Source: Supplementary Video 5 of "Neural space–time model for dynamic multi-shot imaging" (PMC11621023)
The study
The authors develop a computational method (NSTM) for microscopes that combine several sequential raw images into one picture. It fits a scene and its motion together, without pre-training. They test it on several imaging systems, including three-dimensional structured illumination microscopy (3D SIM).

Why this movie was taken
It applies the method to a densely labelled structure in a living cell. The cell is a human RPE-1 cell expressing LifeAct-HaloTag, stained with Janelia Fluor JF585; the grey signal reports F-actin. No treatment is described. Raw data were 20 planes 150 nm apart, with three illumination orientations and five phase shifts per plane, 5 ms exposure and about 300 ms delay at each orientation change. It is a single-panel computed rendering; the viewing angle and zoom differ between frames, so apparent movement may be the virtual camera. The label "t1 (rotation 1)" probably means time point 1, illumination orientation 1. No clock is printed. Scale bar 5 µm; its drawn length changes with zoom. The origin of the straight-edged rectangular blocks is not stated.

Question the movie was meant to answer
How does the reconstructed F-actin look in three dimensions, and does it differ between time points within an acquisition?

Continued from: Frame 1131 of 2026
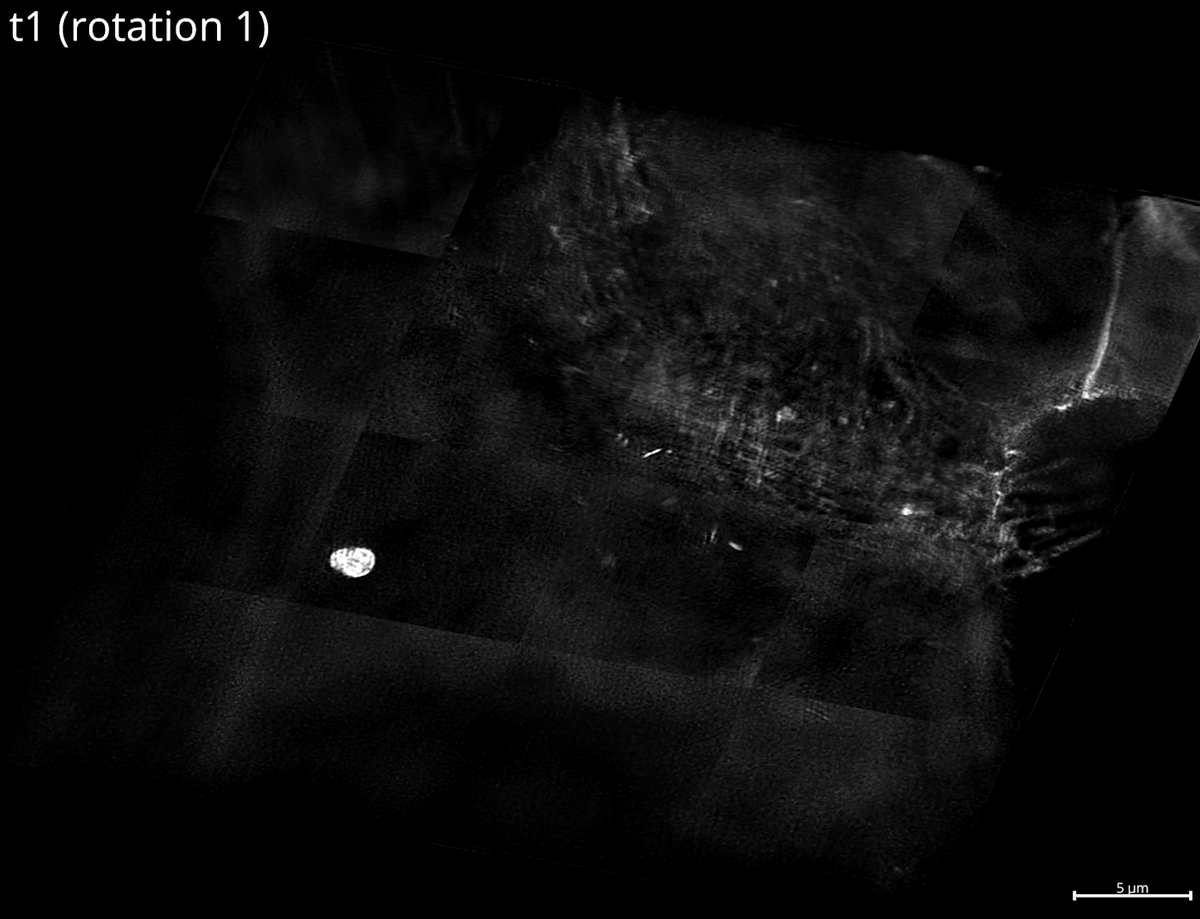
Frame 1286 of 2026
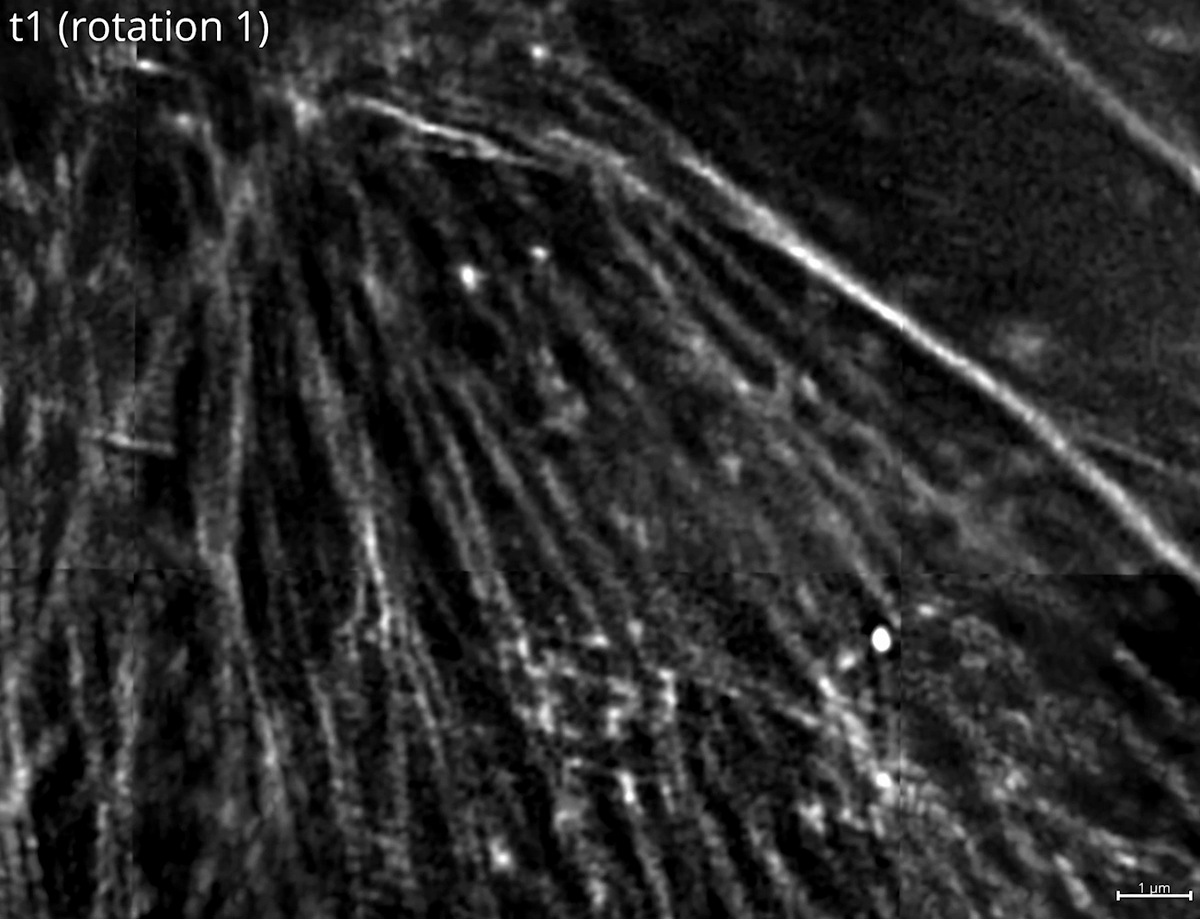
The cell has not advanced beyond t1. The rendering steps down through its depth, then closes in on the main focus. Actin changes from a patchy central mesh above to flank bundles and edge arcs, then to the fan, whose cables are sharpest lowest. This supports basal stress fibres and suggests that the basal layer is tilted, the fan lying a few tenths of a micrometre below the flank. Short edge processes in these lower planes fit retraction fibres; the raised fingers beside the gap give way to a smooth, actin-lined arc, so they are more likely filopodia or links to a neighbour.

The rounded body is sharp only above the flank's bundles, making an internal macropinosome less likely; a surface protrusion or attached fragment fits better.

About twenty bundles fan from the focus, where adhesions probably gather their pull, though none are labelled. The brightest, roughly 0.2 µm wide and over 10 µm long, reaches the corner of the concave edge, and probably carries tension between these sites. Across the fan, bundles meet clustered bright foci and small loops, perhaps branched actin or crosslinked nodes, although a nearby seam makes fine linkage uncertain.

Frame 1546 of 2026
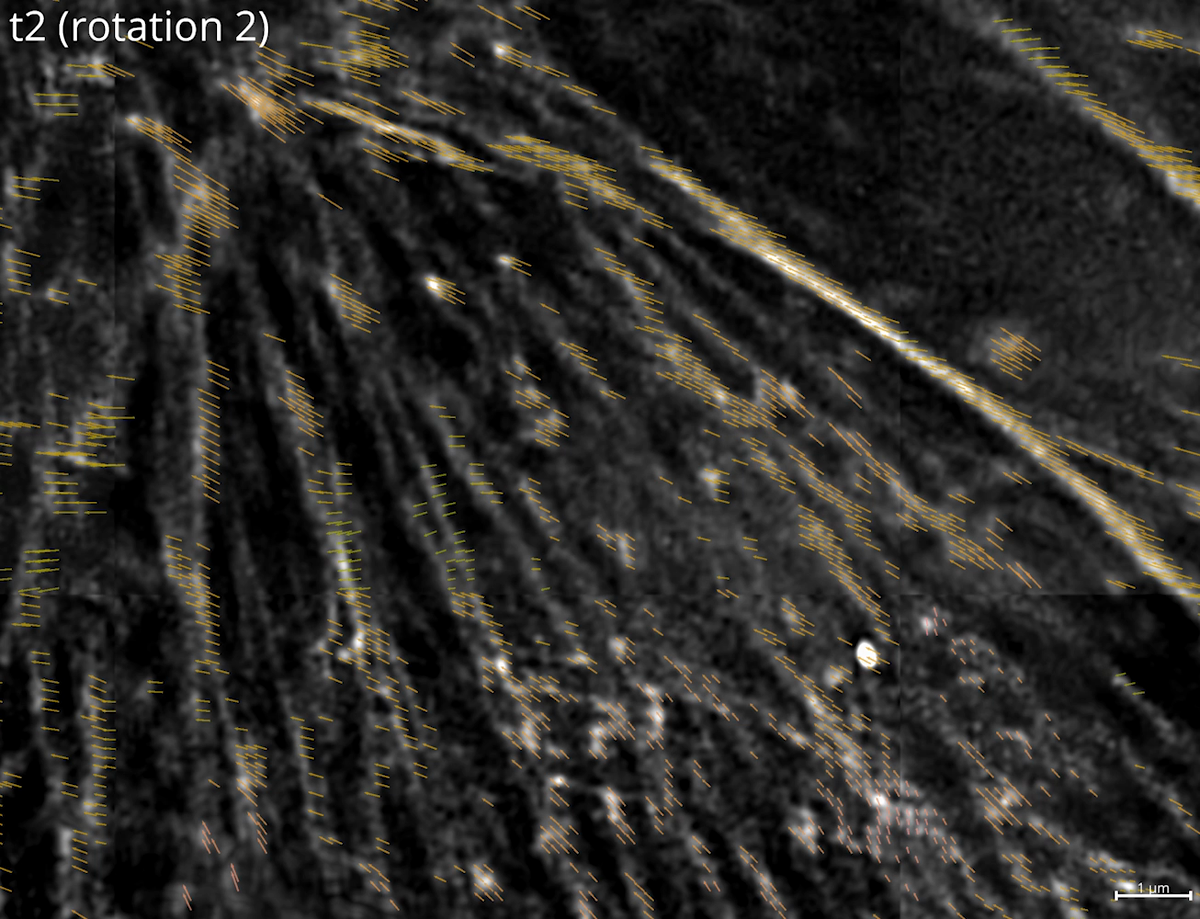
The actin network is carried sideways during the acquisition, with little visible rearrangement. From t1 to t2 the focus moves about 0.35–0.4 µm and the bright spot across the fan about 0.2 µm in one general direction; from t2 to t3 they move a further 0.3 and 0.15 µm. The faint body and bundle beyond the concave edge shift the same way at first, so sample drift could supply some of the shared movement.

The remaining difference, 0.1–0.2 µm over roughly 10 µm, amounts to 1–2% strain, which uneven tension could produce. But between t2 and t3 almost nothing moves on one side of a patch seam while the neighbouring actin moves 0.2–0.3 µm, although the brightest bundle crosses that seam unbroken. Continuous actin should not stop so abruptly, so the separately fitted patches disagree locally, and fine differences are weak evidence for myosin-driven flow.

The main bundles persist without visible breaks. Several fan bundles and foci dim or change shape by t3, possibly leaving this plane or remodelling. The return to t2 is replay.

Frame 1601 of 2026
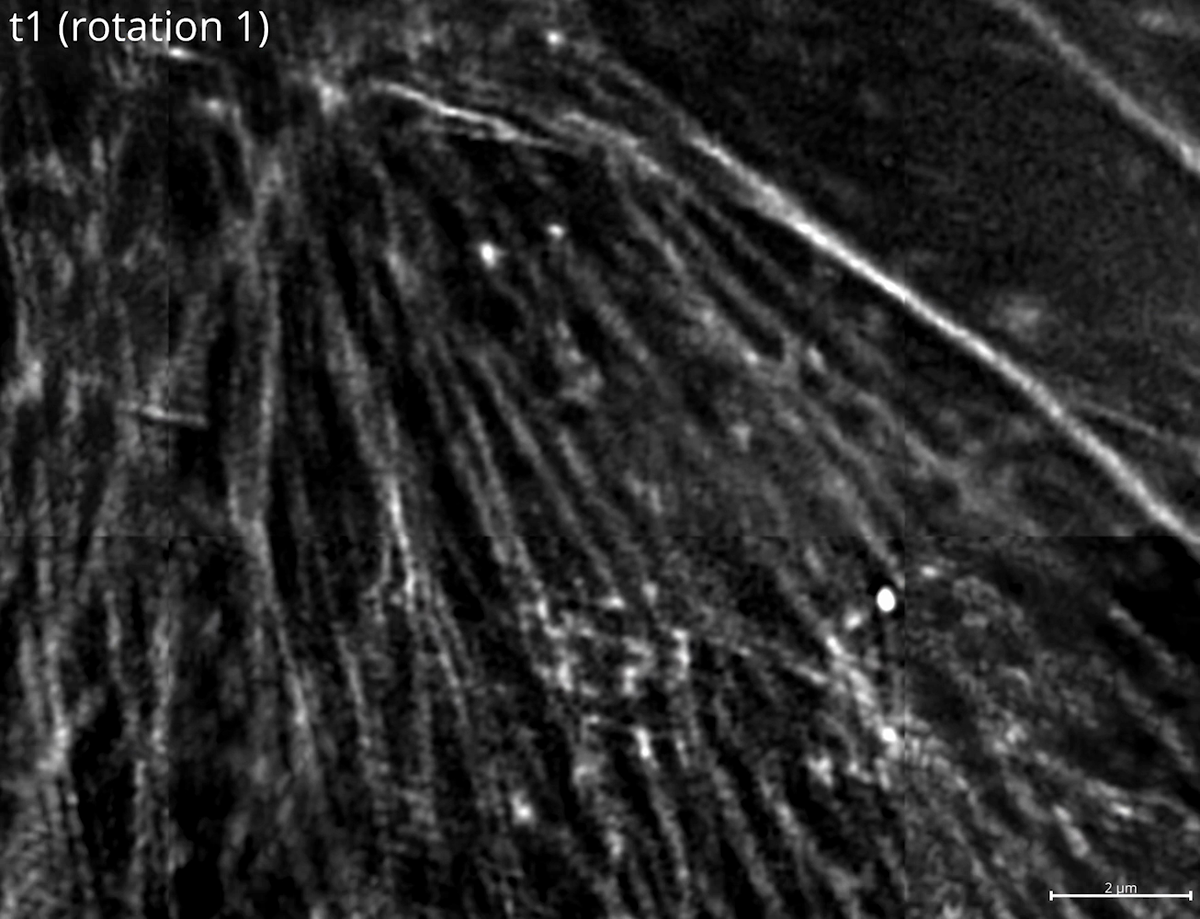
The actin network shows no new biological event. Playback returns from t2 to t1, then the vectors go and the view pans and pulls back by about 6%. The reset moves the focus about 0.3 µm and the bright spot about 0.2 µm while the patch seams stay still. That supports my uneven displacement, but it is the same data in reverse, not recoil.

Without vectors, the fan looks linked sideways. Its bundles pass through a band of bright foci joined by short struts around gaps of about half a micrometre, and a thin oblique strand leads from there toward the foci near the bright spot. In other cells, radial bundles join transverse arcs, and crosslinked actin can form polygonal nets; either could share load here. This cluster lies within one patch, so a seam is unlikely to have created it, though overlap or reconstruction noise remains possible. One bundle splays into finer strands nearby, probably filament bundles separating or changing depth.

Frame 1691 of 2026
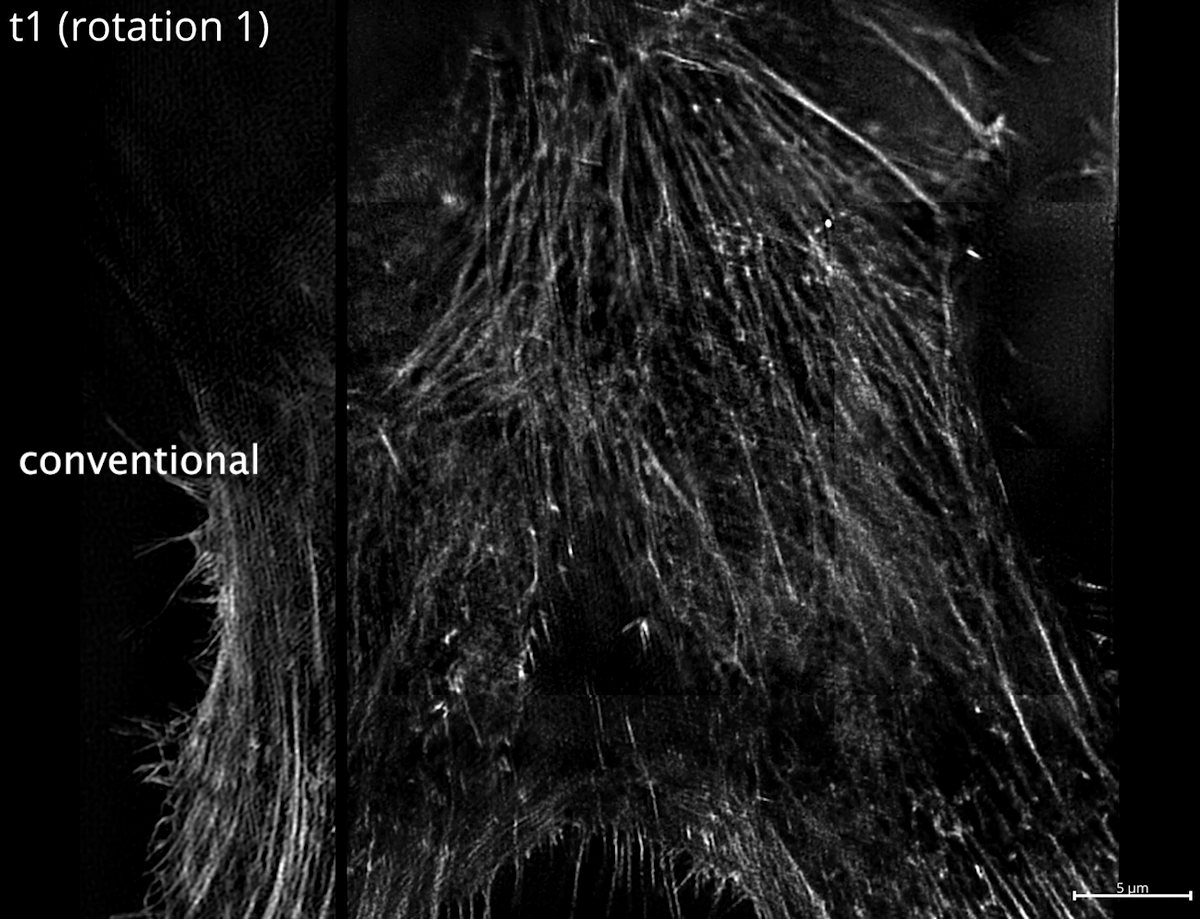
The cell's actin stays at t1: the view pulls back, then a divider sweeps across the flank and replaces it with the conventional reconstruction, so the brightening there is not actin assembly. Conventional 3D SIM combines all three orientations as though the cell were still. Here structures in the fan shifted by several tenths of a micrometre, more than a thin bundle's width, so motion should corrupt fine detail, and the flank now carries stronger oblique cross-hatching. That strengthens my view that its crosswise grain is not a contractile repeat, although motion need not be its only cause.

The marginal processes and the main straight flank bundles appear in both versions, so motion fitting did not invent them. The conventional flank brightens more continuously toward its concave edge, suggesting one dense tension-bearing array that the fitted version renders unevenly between patches.

The wider view also shows interior cables curving from the main fan toward a lateral site beside the flank, possibly another anchorage.

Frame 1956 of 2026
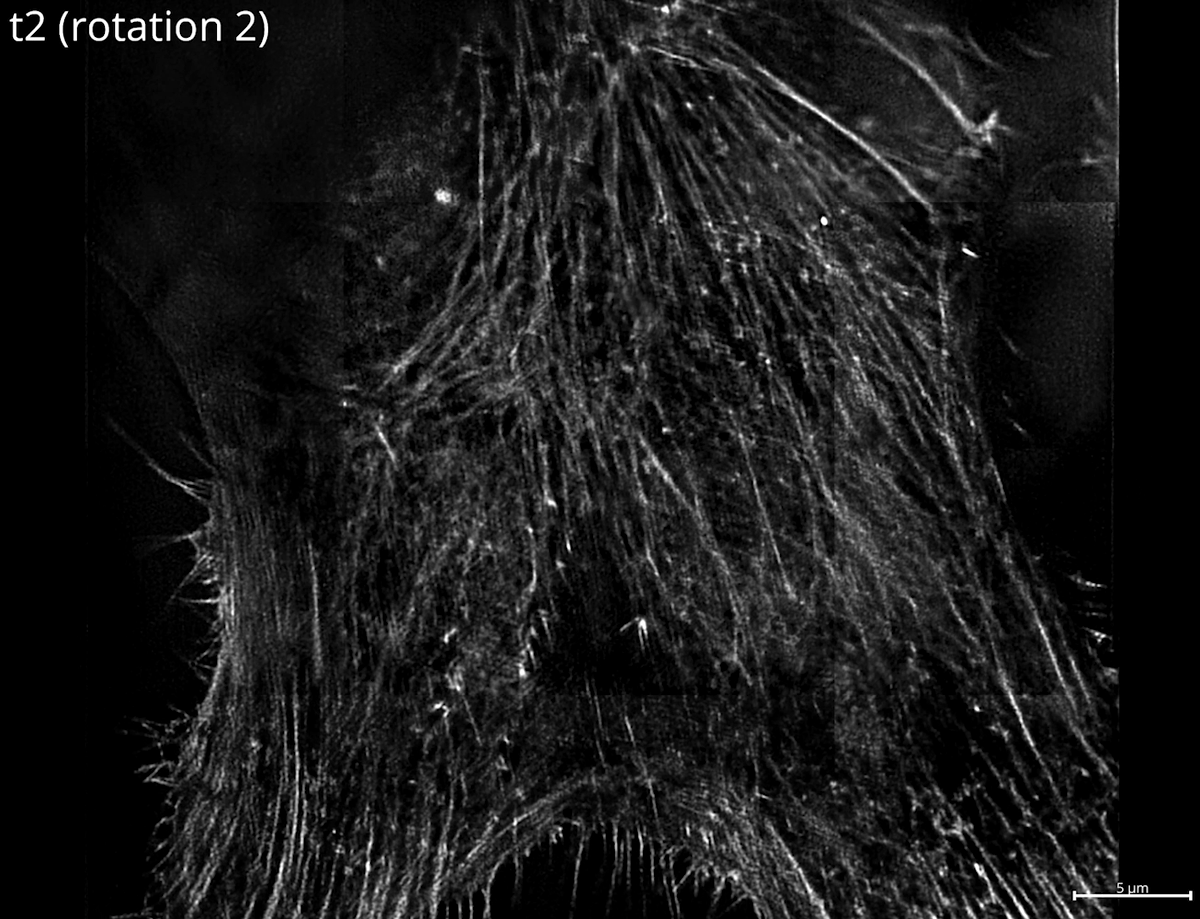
The cell is displaced unevenly: its main fan moves sideways while its flank and lower concave arc stay nearly fixed. With the camera steady, the focus shifts about 0.3 µm from t1 to t2 and about 0.5 µm by t3, the bright spot across the fan about 0.2 µm by t2, and the flank at most about 0.1 µm by t3. The shift grades smoothly, about 1.2% shear by t3, without the matching cross-gradient that rigid rotation would give. Uneven tension, perhaps with an attached neighbour, could produce it.

Depth changes too. Compared with the t1 planes, the t2 and t3 views best match layers roughly 0.2 and 0.4 µm higher, across fan and flank alike. So the cell probably moves almost bodily in depth, through focus drift or settling, besides shearing sideways. A small bright spot beside the fan, not the 2 µm body, strengthens as this happens.

The conventional reconstruction blurs the fan and smears the bright spot but keeps the flank bundles and lower arc crisp, a check free of fitted motion. The flank's depth shift could still contribute to its cross-hatching.

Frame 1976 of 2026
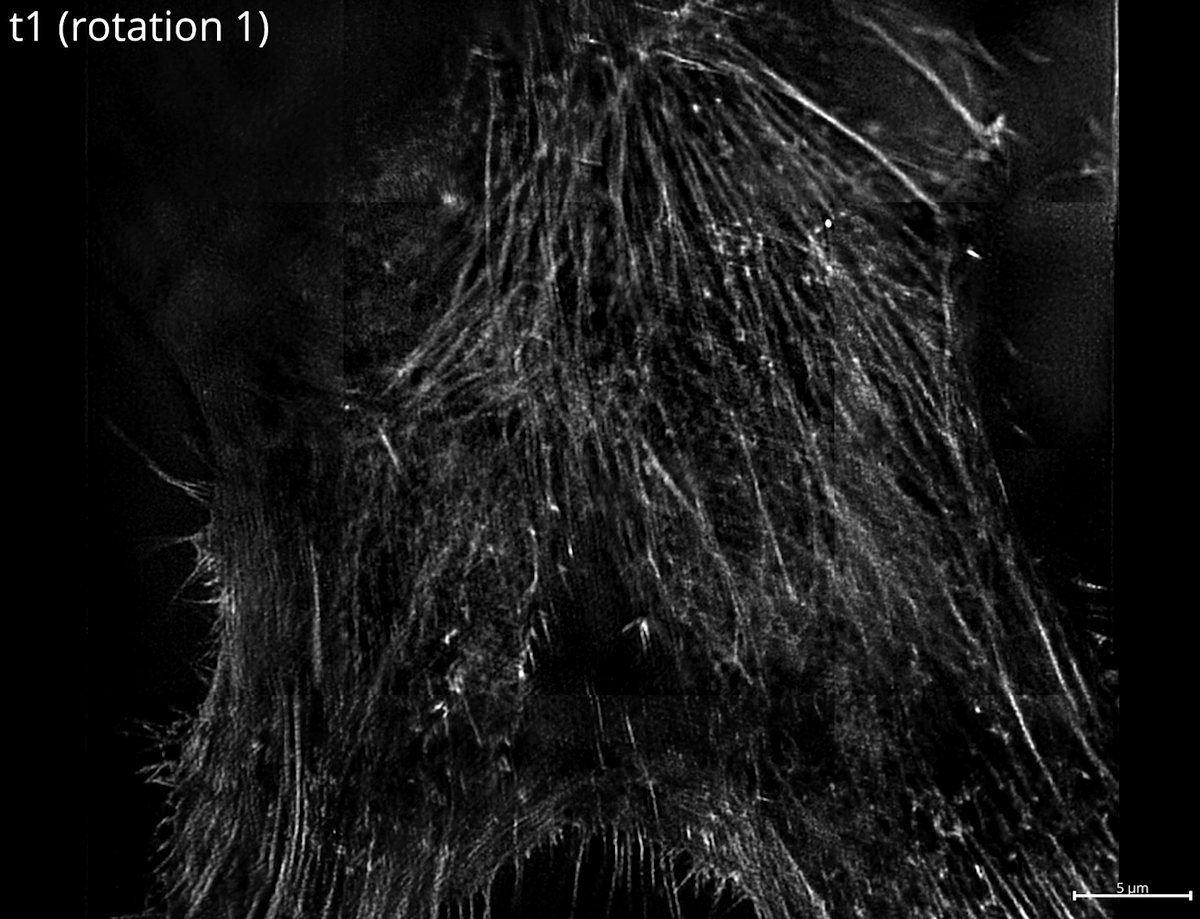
The cell has not gone back; playback steps from t2 to t1, replaying the same uneven displacement in reverse. With the view fixed, the small bright spot beside the fan resets by about 0.3 µm and the bright spot across the fan by about 0.2 µm, while the flank bundles and lower foci barely shift.

Brightness supports the depth reading. In forward order, the small spot beside the fan roughly doubles in total signal, the blur of the 2 µm body strengthens over the flank, the flank and lower arc brighten by about a fifth, and the low-lying fan and its foci dim slightly. The stepped planes placed the spot, body and flank above the fan, so one movement explains all of these: the fixed plane comes to sample slightly higher layers of the cell. Focus drift or settling is therefore a likelier cause of the brightness changes than actin assembly, since no bundle visibly forms or lengthens.

Depth movement that is nearly equal across the cell does not by itself make the fan slide sideways past the flank. The roughly 1% shear therefore remains, although uneven fitting between patches limits confidence in it.

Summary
The RPE-1 cell carries tension through an F-actin scaffold: bundles fan from one focus, parallel cables run along the flank, and arcs line concave edges between probable anchorage sites. Adhesions and myosin are unlabelled, so their roles are inferred from other adherent cells. Stepping through depth (frames 1–176 and 1131–1286) places the fan lowest, the flank and arcs slightly higher, and a patchy mesh above, with a compact actin-rich body above the flank; the basal layer therefore seems tilted.

In the first acquisition (to frame 726), the orientations span about 1.6 s. Close up, flank actin shifts by only 0.01–0.05 µm sideways, edge processes included (frame 466); in the oblique volume, the flank shifts about 0.1 µm and the fan about 0.2 µm. With a longer, unstated delay (from frame 831), the volume displacements grow to about 0.25 and 0.6 µm with the same pattern. In the face-on plane the fan focus moves about 0.5 µm sideways by t3 and the flank at most 0.1 µm, while most of the cell also shifts about 0.4 µm in depth (frames 1692–1976). No main bundle visibly breaks or forms. The network was therefore mostly displaced rather than rebuilt: a nearly uniform depth movement, probably focus drift or settling, plus a sideways shear. Returns to t1 are replay, and most other apparent change is camera, depth or reconstruction method.

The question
Partly answered. The three-dimensional organisation is clear: the volume at frame 726 shows the fan, arcs, flank cables and marginal processes together, and the two depth series separate them. Fine texture is less trustworthy, because patch seams and regular striping remain.

Time points do differ. Displacement reaches about 0.2 µm in the shorter acquisition and several tenths of a micrometre with the longer delay (frames 1076, 1546, 1956–1976). The conventional reconstruction blurs the fan but keeps the flank bundles and lower arc crisp, giving partial support without fitted motion. The movie does not establish the cause: there is one cell and no independent ground truth, and in one patch fitted motion stops abruptly at a seam (frame 1546).

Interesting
1. The fan moves sideways while the flank stays nearly fixed, a smooth shear of about 1.2% that rigid rotation does not explain. Depth drift explains the brightness changes but not by itself this difference. It could mean uneven tension or adhesion, with moderate confidence that the shear is real and low confidence in its cause. Imaging with substrate beads and an adhesion marker, then inhibiting myosin with para-nitroblebbistatin, would separate cell strain from drift.

2. A band of bright foci joined by short struts crosses the fan (frame 1286). It could be a crosslinked or branched node network sharing load between radial bundles. Confidence is low to moderate: it sits within one patch and the foci are faintly visible in the conventional reconstruction too, but overlap or noise could mimic the struts. Labelling α-actinin and Arp2/3, and cutting single bundles with a laser while watching neighbours recoil, would test it.

3. The roughly 2 µm body above the flank is filled with mottled signal and does not visibly swell. It is brightest in the uppermost planes, so its top may lie outside the volume. I favour a surface protrusion or attached fragment over a bleb or macropinosome, with low to moderate confidence. A taller stack, a membrane dye, fluid-phase dextran and minutes-long imaging would distinguish them.

